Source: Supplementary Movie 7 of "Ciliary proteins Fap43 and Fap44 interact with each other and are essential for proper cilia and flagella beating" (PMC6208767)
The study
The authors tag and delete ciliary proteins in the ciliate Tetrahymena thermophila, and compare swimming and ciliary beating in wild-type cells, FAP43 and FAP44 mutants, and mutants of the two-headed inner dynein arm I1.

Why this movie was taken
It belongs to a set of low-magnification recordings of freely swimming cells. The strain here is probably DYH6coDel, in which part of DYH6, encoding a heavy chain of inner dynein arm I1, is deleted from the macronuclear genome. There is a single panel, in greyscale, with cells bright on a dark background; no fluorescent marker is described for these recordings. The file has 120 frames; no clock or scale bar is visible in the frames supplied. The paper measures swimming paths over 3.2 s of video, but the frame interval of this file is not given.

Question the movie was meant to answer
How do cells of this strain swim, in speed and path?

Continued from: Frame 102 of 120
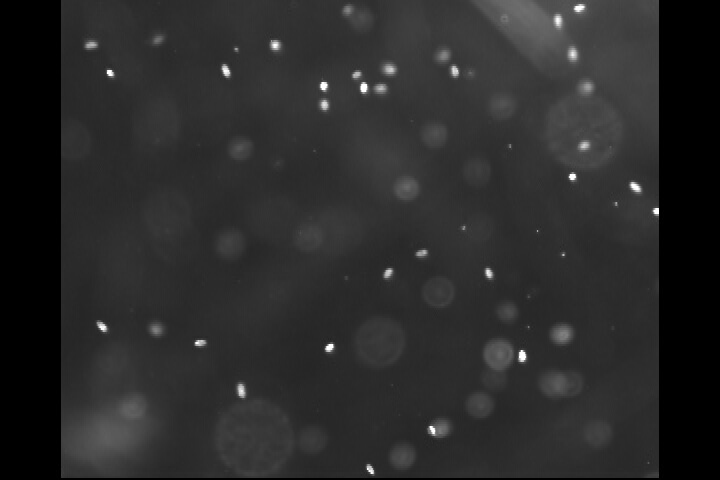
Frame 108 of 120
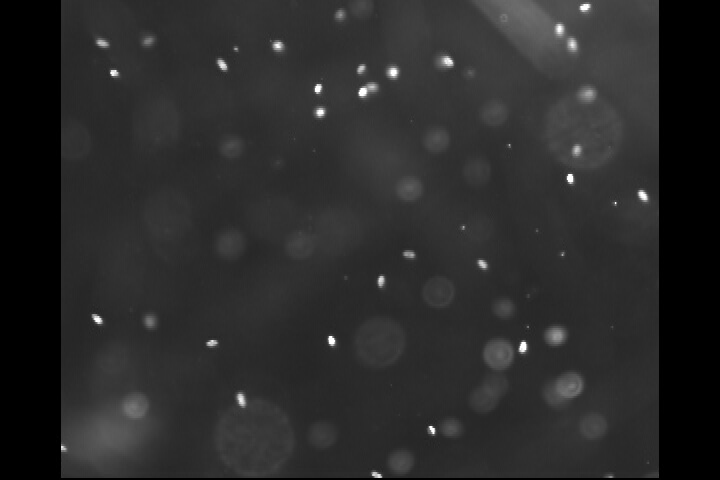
The tight looper below the middle of the population now heads upward, its axis swinging anticlockwise just past upright, so it has gone round more than two and a half times on forward ciliary thrust. A persistent asymmetry in net ciliary force, possibly with surface drag, suits this best, though I cannot tie it to loss of I1.

To its upper right, one cell travels almost level while its axis tilts clockwise past level, the reverse of its previous swing. This cell had curved slowly anticlockwise until now, so it may be adding a helical wobble to its arc. Its two neighbours keep turning anticlockwise, as do two cells at and below the large fixed disc, while one cell nearer the right edge tilts clockwise on its wavy course.

Near the bottom, the blurred body fully clears the fixed sharp cell without shifting it, supporting passage at different depths. In the upper middle, two cells draw together until their outlines touch, while to their right a sharp swimmer overlaps a blurred one; none visibly recoils.

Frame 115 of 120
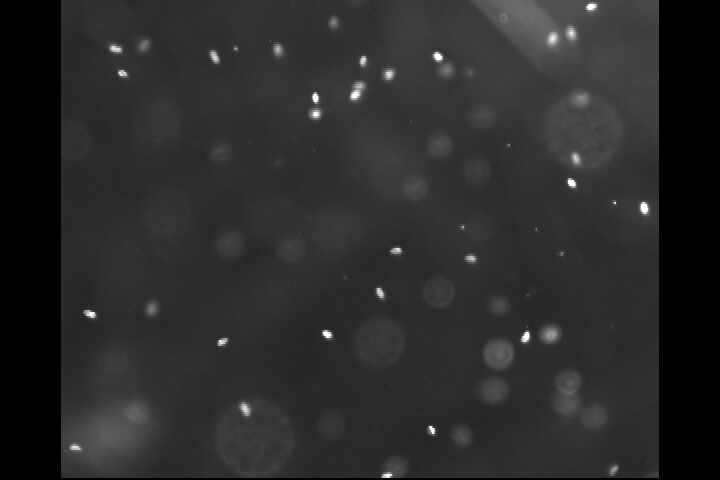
The tight looper below the middle of the population keeps forward ciliary thrust and swings anticlockwise from near upright to oblique, with its path bending up and sideways. It is well into its third turn in the same sense, so its net thrust is probably lastingly asymmetric, perhaps with drag near a surface.

To its upper right, the cell that tilted slightly clockwise now swings back to level while still travelling almost sideways. This back-and-forth adds a small helical wobble to a path that had curved one way before, so both patterns can appear in one cell, whatever the state of I1. On the left, the near-straight swimmer completes another of its regular swings, the clearest narrow helix here.

In the upper middle, the sharp and blurred swimmers separate cleanly, as cells at different depths would. The touching pair stays in contact in outline while drifting together, and two cells to its left close in on each other. None recoils. The fixed cell near the bottom gains no ground.

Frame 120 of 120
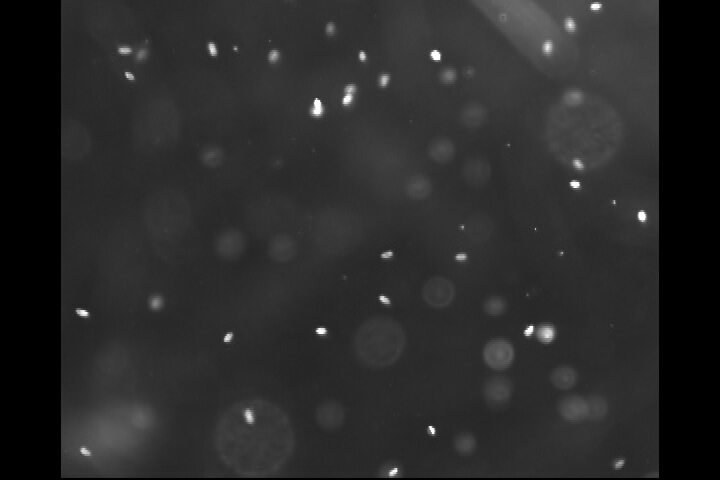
The cells end the movie as they began, advancing on steady forward ciliary thrust, mostly at the same pace. The tight looper below the middle of the population levels out and now heads mostly sideways, late in its third anticlockwise turn. That further supports lastingly asymmetric thrust or surface drag. Two of its neighbours turn the same way; two cells in the lower left turn clockwise, though cells there have been rocking both ways on advancing paths. The cell to the looper's upper right that had begun to wobble stays nearly level and adds no clear new swing.

In the upper middle, two cells close in until their outlines merge, while the touching pair drifts on together; none recoils. A sharp swimmer nearby rounds up with little displacement, probably pointing into depth. The cell near the bottom remains fixed.

If this is DYH6coDel, disrupting I1 leaves sustained forward swimming and helical rotation possible, but without known timing or a labelled wild-type comparison, neither slower speed nor altered steering can be assigned to it here.

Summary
Tetrahymena swims by beating hundreds of cilia, in which dyneins slide doublet microtubules; inner arms such as I1 shape the bend. Timing is known only in frame numbers. From frame 1 to 120, most cells advance forward, about 0.8 body length per six frames, without visible reversals. Two kinds of path coexist. Many swimmers follow wavy, advancing paths on which body axis and heading swing to and fro every 22–40 frames or so, as helical rotation would produce. The clearest, left of the population, makes about five regular swings while travelling some 12–13 body lengths (frames 1–120). Others circle: below the middle, one goes round about 2.7 times on a circle only two body lengths wide (loops closing near frames 49 and 87), and two neighbours complete about 1.5 and 1.2 wider turns. Cells meet and separate without recoil; one pair swims joined in outline for about five body lengths before parting (frames 28–67). One cell near the bottom does not swim; it shifts only about half a body length, much as specks in the water drift.

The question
The movie answers it partly. Cells of this strain swim forward steadily, on paths from nearly straight helices to tight circles. Absolute speed is not answered: no scale or frame interval is given. If the file spans 3.2 s, a typical swimmer makes about five body lengths per second, probably slower than wild type, which swam at about 400 micrometres per second in another study (PMC9776847). In another recording from this paper, strain unlabelled, cells cover about 1.8 body lengths per six frames on almost straight paths, more than twice the pace here. That points to slow, curved swimming in this strain, if both were filmed at the same rate. Helical pitch is about four body lengths in both, so rotation seems to slow along with speed. With an uncertain strain, none of this can be firmly assigned to loss of I1.

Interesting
1. Helical and circling swimmers coexist, and nine of the ten sharp swimmers that curve strongly do so anticlockwise as viewed. A shared handedness of rotation near one surface would explain the bias; lasting ciliary asymmetry, or uneven assortment of macronuclear alleles, could add to it. One cell appears to leave an arc for a wavy course after frame 73, which favours surroundings over a fixed defect. Coexistence is clear, cause unknown. Track swimmers in three dimensions, near and away from surfaces, alongside wild type, and genotype clones.

2. Cells that overlap in view show no visible avoiding reaction (pairs separating by frames 67, 73 and 102). Many probably pass at different depths, so reduced mechanical response is only speculation. Test with controlled collisions or with depolarising potassium, which triggers calcium-dependent reversal, and film the cilia.

3. The cell near the bottom gains no ground by swimming. It could be dead, weakly attached, or beating without net thrust. Its lack of swimming is clear, the reason is not. High-speed imaging of its cilia with a viability dye would distinguish these.

